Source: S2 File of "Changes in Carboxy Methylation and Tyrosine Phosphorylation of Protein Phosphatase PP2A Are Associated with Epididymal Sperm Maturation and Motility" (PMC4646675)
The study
The authors isolate bull sperm from successive regions of the epididymis and examine the methylation, tyrosine phosphorylation and activity of the phosphatase PP2A, and whether manipulating it affects sperm movement.

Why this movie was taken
It shows recordings from a computer-assisted sperm analyser (CASA) of bovine sperm in HEPES buffer with glucose and BSA after 10 min at 37°C; the text indicates these are caudal epididymal sperm. Three panels play on one slide: A (top left), untreated control; B (top right), 1 mM L-homocysteine and adenosine, used to raise S-adenosylhomocysteine, a feedback inhibitor of methyltransferases; C (bottom left), 5 nM okadaic acid, a dose used to inhibit PP2A but not PP1. Bottom right is caption text. Greyscale, with no fluorescent marker described; sperm appear bright on dark. The slide says each recording lasts 3 s in real time; whether the clips are repeated or slowed in the file is unsure. No clock or scale bar.

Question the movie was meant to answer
How do sperm move in each of the three conditions, and do the treated panels differ from the control?

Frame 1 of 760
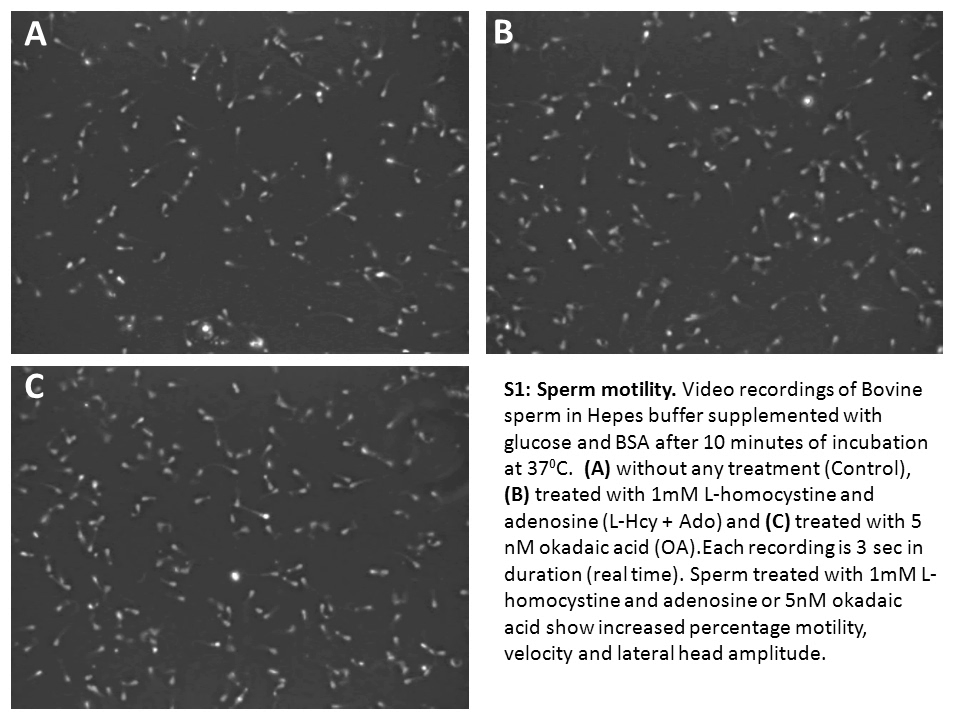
Each cell here is a bull sperm: a flat, paddle-shaped head carrying condensed DNA, a midpiece packed with mitochondria, and a long flagellum. Dynein motors slide the flagellum's axonemal microtubules, using ATP from glycolysis and respiration, and the resulting bends push the cell forward and swing the head from side to side. Mature sperm make essentially no new nuclear-encoded proteins, so they adjust this beat largely by modifying existing ones. In other work, cAMP and PKA phosphorylation promote motility, while phosphatases such as PP2A oppose it in caudal sperm (PMC9737803).

The experiment tries to weaken that brake in two ways. Okadaic acid (C) inhibits PP2A directly. Homocysteine plus adenosine (B) should raise S-adenosylhomocysteine and so block methylation of PP2A's catalytic subunit. Whether that lowers PP2A activity is less obvious, since methylated PP2A has been described as the inactive form in caudal sperm (PMC9737803). Other methyltransferases would be hit too, and adenosine could signal on its own. If both treatments release the flagellum, treated sperm should swim more, faster and with wider head swings, as the slide's caption claims.

For now, sperm in all three panels lie mostly dispersed and point in every direction, with only small groups touching, notably in B. Some flagella show as straight or curved tails, but many are too faint to follow. A curved tail could be beating or stalled, so this single frame cannot say which cells are motile.

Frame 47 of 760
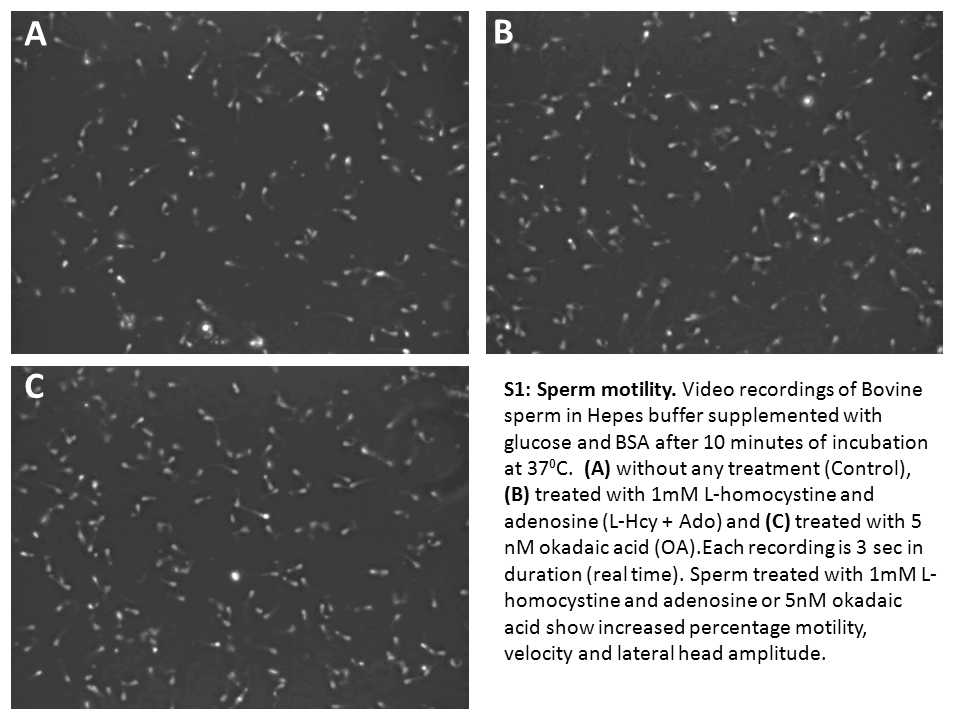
Dynein-driven flagellar beating is carrying roughly a third of the untreated sperm (A) along, so these cells are motile without PP2A inhibition. Most of the movers do not swim straight: they trace smooth arcs two to three head lengths in radius, some turning one way and some the other. In other work, bull sperm that do not roll about their long axis swim in circles whose curvature reflects an asymmetric flagellar beat, while rolling straightens the path (PMC8387022); that probably explains these arcs. A few go straighter: one bright-headed sperm right of A's centre advances head first by about four head lengths, and another in the upper middle by about three.

The other two thirds, including the bright cell at lower right, hardly travel. Such a mixture would fit uneven activation of caudal sperm, though damage or sticking to the glass could also hold cells in place. Near the lower-left debris, a swimmer runs into a group of stationary heads that was there from the start.

In B and C, every head and tail keeps its position. Complete stillness, without even drift, probably means these clips have not started to play, so it says nothing about the drugs. A's movement is therefore only the baseline.

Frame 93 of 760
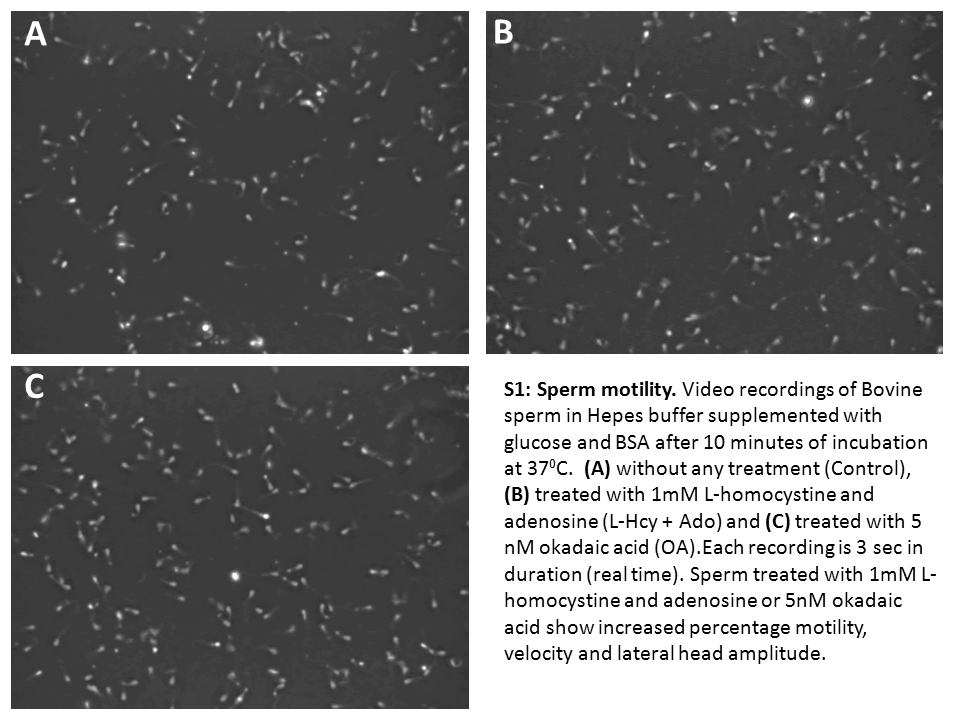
The motile third of the untreated sperm (A) keeps circling or running, and their meetings look like crossings rather than adhesion. The same bright-headed sperm right of centre swims on for another four head lengths or so, reaches the bright particle in the upper right, and then turns its head aside. The straight swimmer in the upper middle gains about three more and comes alongside a stationary sperm. Elsewhere many movers extend their arcs, and a few by now have closed much of a loop, as expected if their asymmetric beat persists without rolling.

Near the centre, heads overlap briefly and then lie apart, and the cluster to the right of centre separates. At lower left, the swimmer that ran into the stationary group passes through it and leaves on the far side, while the stationary heads stay. Its flagellum pushes hard enough to escape, so that group is not a trap for active cells.

Between these swimmers, most cells still hold their positions, including the bright one at lower right with its curved tail. The control therefore remains a mixed population. Their flagella could be inactive, damaged or stuck.

B and C remain completely still, so no drug comparison is possible yet.

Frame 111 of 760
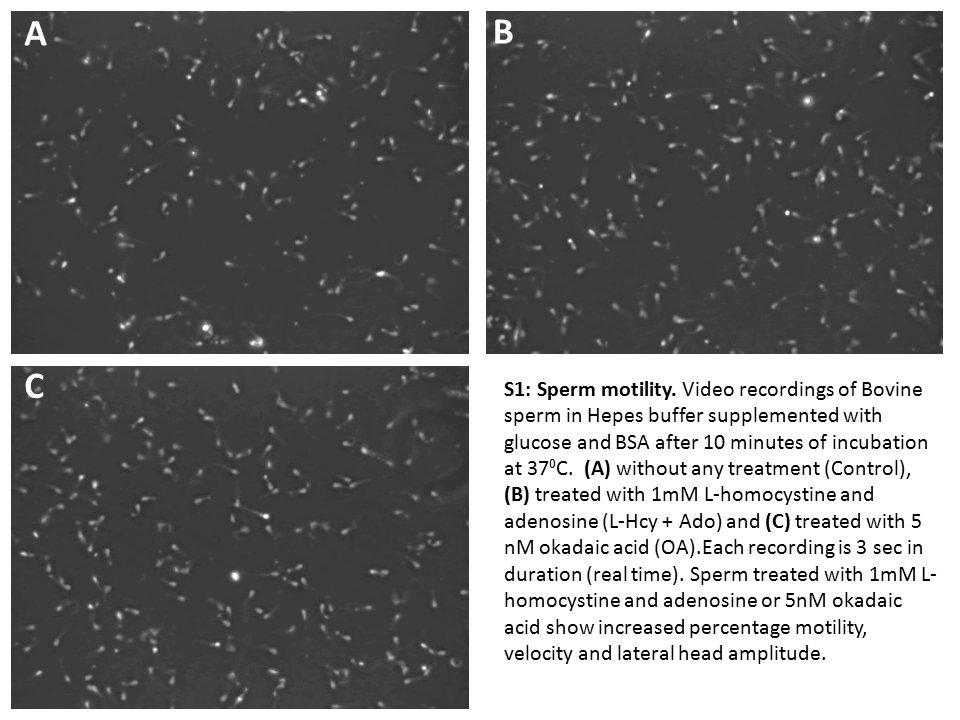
Sperm treated with homocysteine and adenosine (B) are now swimming, so their flagella are active and the earlier stillness was indeed a waiting clip. Well over half of the heads are on the move, compared with about a third in A, and within eight frames a typical mover advances a little over one head length. A group below and right of centre spreads apart. Bright particles stay put, so the cells are propelling themselves rather than drifting with the fluid.

Right of centre, what looks at first like a bright sperm with a hooked tail resolves as a swimmer curls away: a compact bright particle lies against a fainter sperm whose head stays in place with its tail straight behind. The hook probably belonged to the passing cell, so it is not evidence of a held sperm beating its tail.

Movement this widespread would fit a weakened phosphatase brake, but adenosine signalling or simply a more active sample could do the same.

The control sperm freeze early in this interval, almost certainly because their clip ended after about 100 frames. If those frames cover the stated 3 s, control movers swam at roughly three head lengths per second. C has not started.

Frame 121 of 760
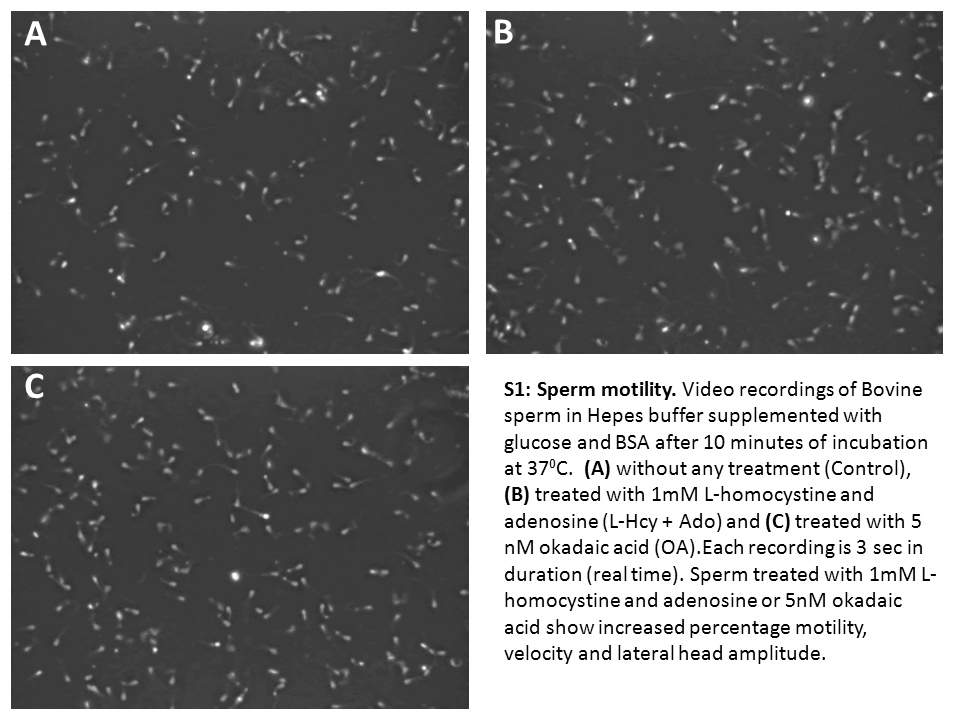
Vigorous flagellar beating keeps most of the homocysteine-adenosine population (B) moving. Over these ten frames a typical moving cell covers about one and a half head lengths of path, against just under one for movers in the control, so if the clips play at the same rate B's sperm are faster as well as more often motile. Their heads also swing more widely from side to side, so many leave a zigzag rather than a smooth line, a sign of larger flagellar bends. An eased PP2A brake would predict all three, though this movie reports only movement.

In the upper right of B, swimmers crowd past a stacked pair of stationary heads and string out into a loose row with it. They could be crossing near the glass or weakly sticking head to head; whether the row disperses should help decide.

Not every treated cell makes progress: a long-tailed sperm near the top and a curved-tailed one at the left stay almost in place. Left of centre, a swimmer approaches a stationary sperm and its head slides against the other's. B is a mixed population too. A and C remain paused.

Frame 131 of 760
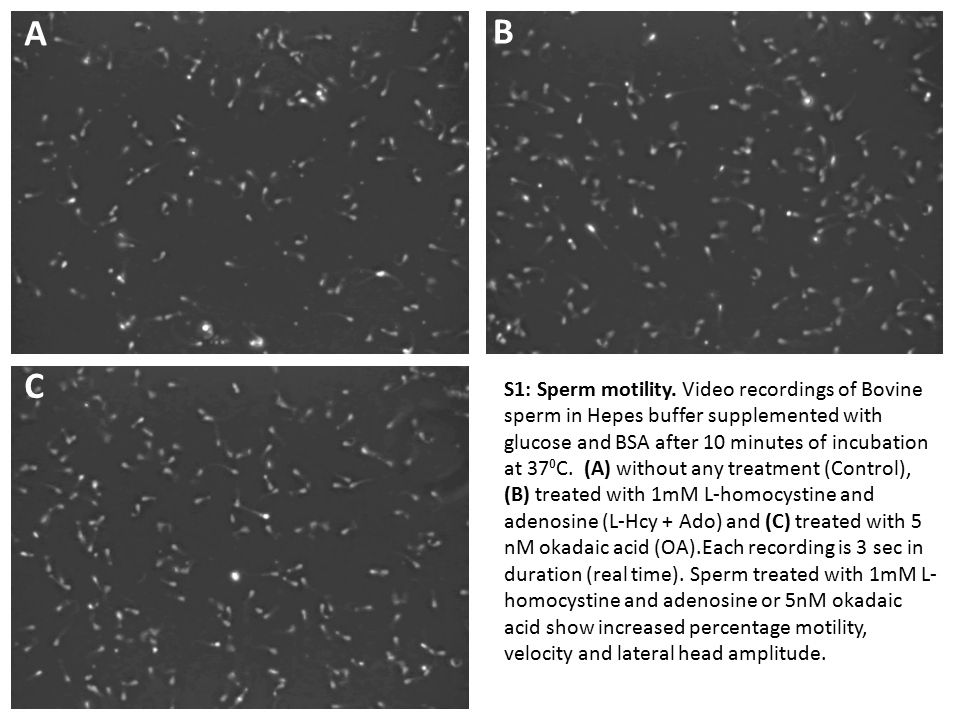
The loose row of homocysteine-adenosine-treated sperm in the upper right of B has come apart, which mostly answers the question left open earlier. The swimmers that formed it leave at different angles, so they were crossing near the glass. Two stacked heads at its base stay exactly where they were, so those cells are probably stuck or immotile; only the motile members had thrust to leave.

Left of centre, a stationary head suddenly looks far brighter. A swimmer's head has slid over it: the two lie side by side early in the interval and then merge into a single bright shape. The flash is therefore overlap of two cells, not a change in the stationary sperm.

Elsewhere most heads continue along short arcs or zigzags, advancing between one and two head lengths. The pace of movement is steady from frame to frame, so the faster swimming in B than in A is not an artefact of jumps in playback within this clip. The long-tailed sperm near the top makes no headway, so B's response remains mixed. A and C stay paused.

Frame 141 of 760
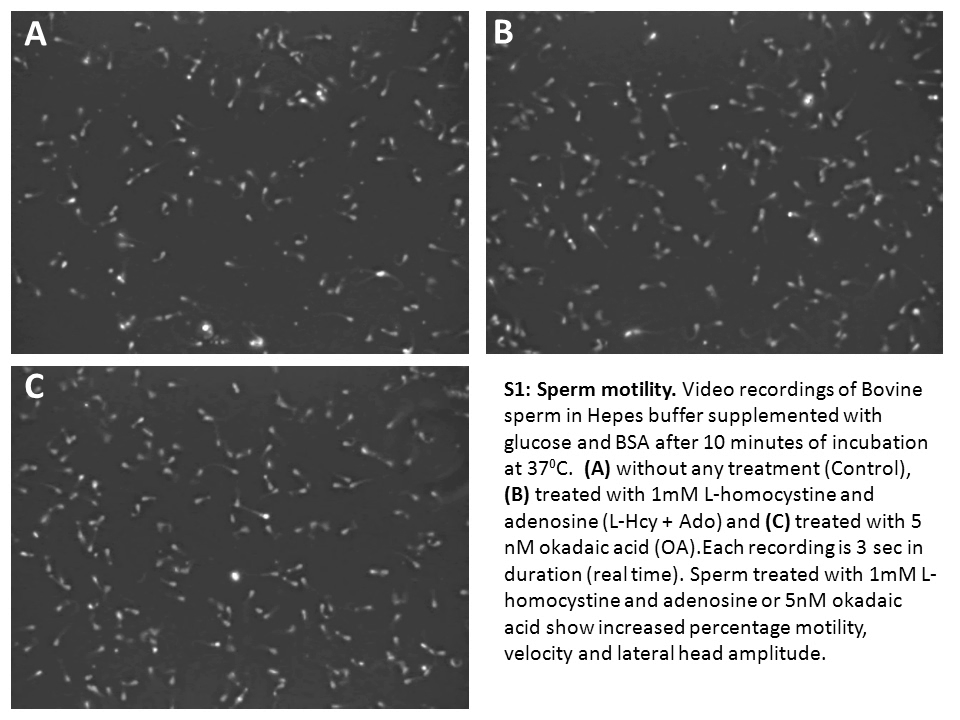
The homocysteine-adenosine-treated sperm (B) keep swimming, and their traffic keeps remaking itself: heads above and right of centre draw into a loose arc, close to where the earlier row had scattered. Repeated gathering and breakup suits crossing swimmers, though a denser area toward the right edge also holds several cells that never move and is therefore always crowded.

Left of centre, the swimmer that had slid over the stationary sperm emerges beyond its head and swims clear. The stationary head dims to its former brightness and stays in place, its tail straight behind it. The earlier flash was therefore a crossing, and a contact of about twenty frames left no lasting attachment. The swimmer slowed while it was in contact, so even a brief obstruction by stuck cells costs progress.

Other flashes may have the same origin, or may come from flat heads turning or leaving focus. The long-tailed sperm near the top makes no headway, so this treatment has not mobilised every cell. A and C remain paused.

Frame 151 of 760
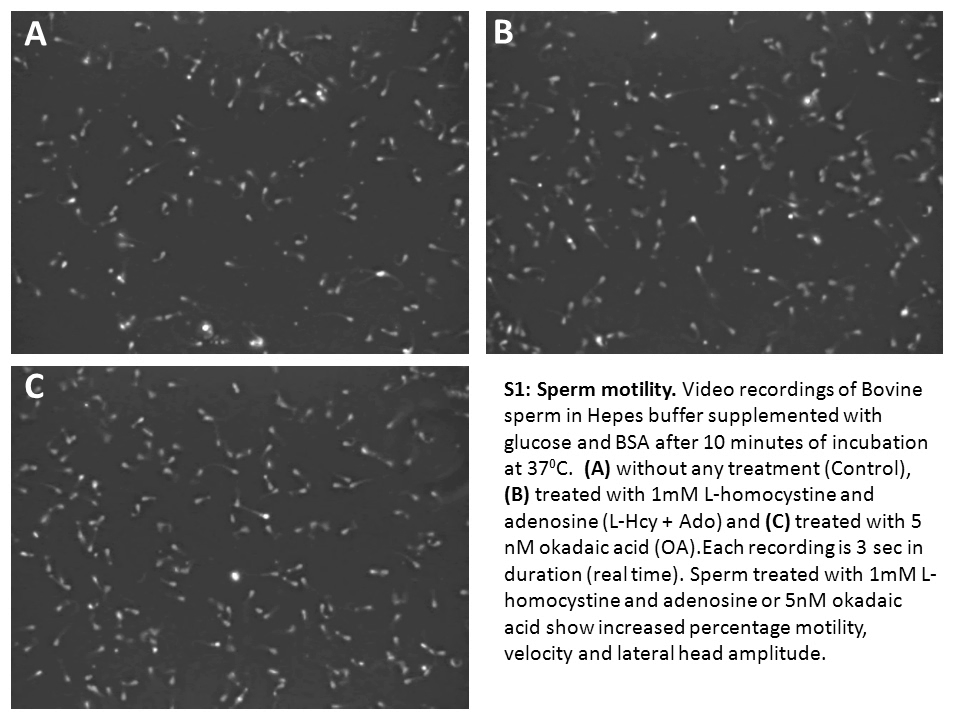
Flagellar thrust keeps most homocysteine-adenosine-treated sperm (B) from settling into lasting groups. The loose arc above and right of centre breaks into scattered, differently angled heads, much as the earlier row did. The denser area toward the right edge also changes its arrangement as swimmers arrive and leave, while a few stationary heads within it keep their places.

Near the centre, two sperm swim toward each other and meet head to head. Their heads merge into one bright point with two tails trailing from it, so this flash again marks overlapping cells rather than a change within one. Whether they part, or travel on together, will show how strong the contact is. The flare near the bottom left fades and another appears farther left, and these could be further overlaps or heads turning. Brightness alone therefore says little about a cell's health or drug response.

The long-tailed sperm near the top gains no ground. Some cells still fail to progress despite the treatment. A and C remain paused.

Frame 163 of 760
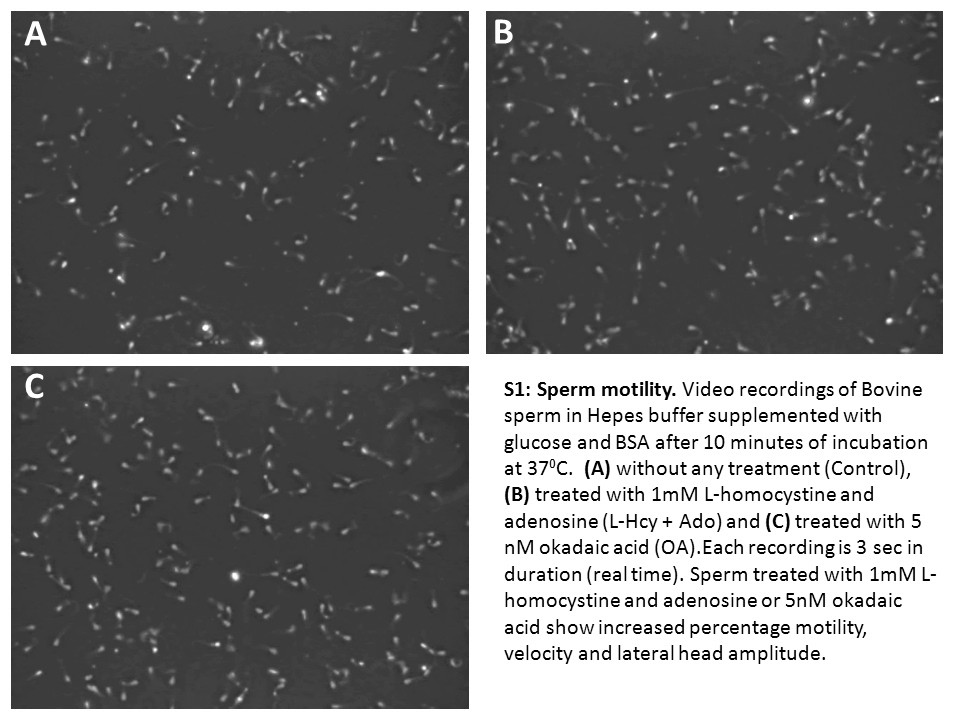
The homocysteine-adenosine-treated sperm (B) keep swimming, and the two cells that met near the centre now travel together. Their joined bright head separates into two heads lying side by side, and both advance about three head lengths, at least as fast as a typical mover here. Their flagella therefore drive them well despite the contact. They could be loosely attached or simply steered onto the same heading by each other's flow; in mouse, sperm tethered in pairs can swim with a narrowed path (PMC4354980).

Near the bottom left, several heads draw together and then spread apart, and a second loose group forms below and right of centre and has begun to scatter. Most short-lived gatherings like these are explained by crossing swimmers.

The long-tailed sperm near the top still makes no headway. Right of centre, the compact bright point still lies against a fainter sperm that has not moved, so a non-progressing cell and a particle share that place. A and C remain paused.

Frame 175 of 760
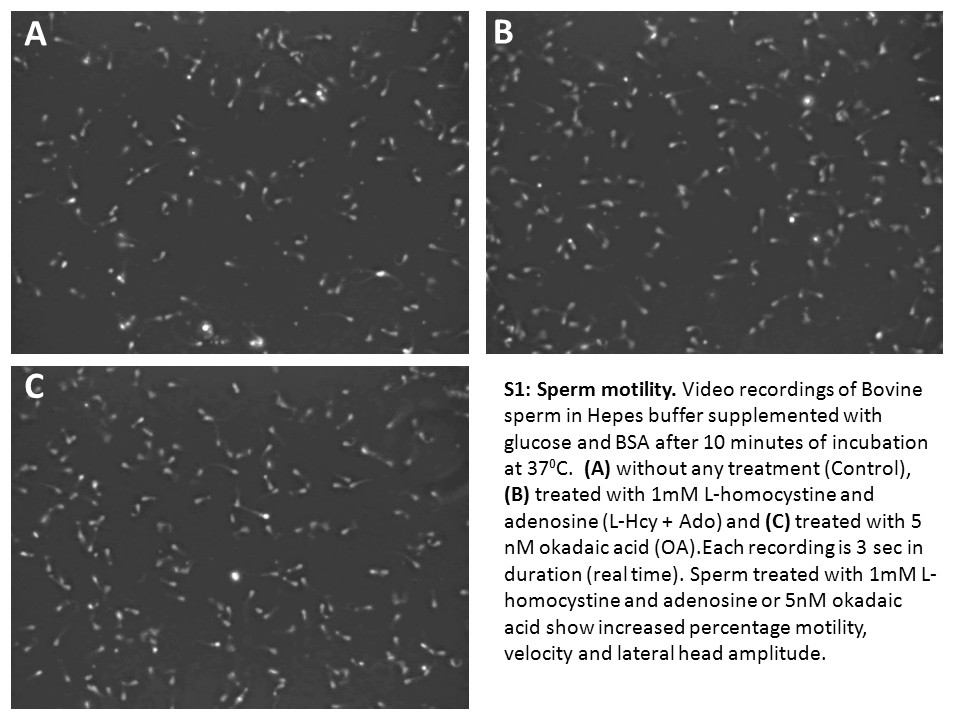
The homocysteine-adenosine-treated sperm (B) keep swimming along arcs and zigzags. Near the lower right, a bright head moves obliquely downward by about two and a half head lengths, close to the usual pace of moving cells in this panel. Just above it, another sperm keeps its head in one spot while its tail swings from side to side. Its flagellum is beating, so this cell fails to progress because its head is held, probably on the glass.

Right of centre, by contrast, an upright sperm holds the same place with a tail that stays straight, so its flagellum is probably inactive. The cells that gain no ground are therefore of at least two kinds, and only the second would count as lacking motor activity.

A slanting row near the right edge disperses early, as earlier groups did. Just left of it, a moving head comes to lie beside the stacked stationary pair and remains there. The long-tailed sperm near the top and the faint sperm beside the bright particle are also still in place. A and C remain paused.

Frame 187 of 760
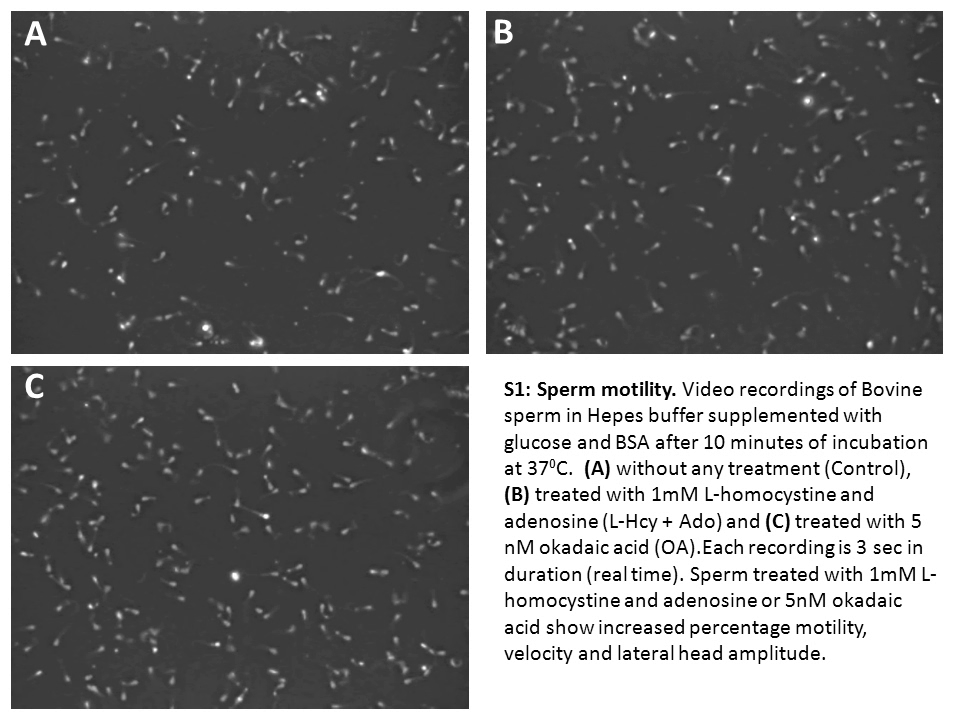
The homocysteine-adenosine-treated sperm (B) keep swimming, and one meeting near the centre can be followed closely. A swimmer runs head first into a sperm whose tail is curled tightly and which barely advances. A second swimmer arrives from the other side, so three heads touch by late in the interval, and a bright spot appears where the two swimmers overlap. Swimmers near glass often obstruct one another like this. Weak head adhesion is also possible, so separation will be the test.

The curled cell slowly swings its head without going anywhere, so a tightly bent flagellum seems to give little useful thrust.

The bright head at the lower right advances by almost another two head lengths, so its flagellum gives sustained thrust. The upright sperm right of centre still gains no ground, strengthening the case that it is inactive. The side-by-side heads nearer the right edge stay crowded, so lasting adhesion among a few of them cannot be excluded.

An eased phosphatase brake could support the widespread swimming, but clearly does not give every cell the same movement. A and C remain paused.

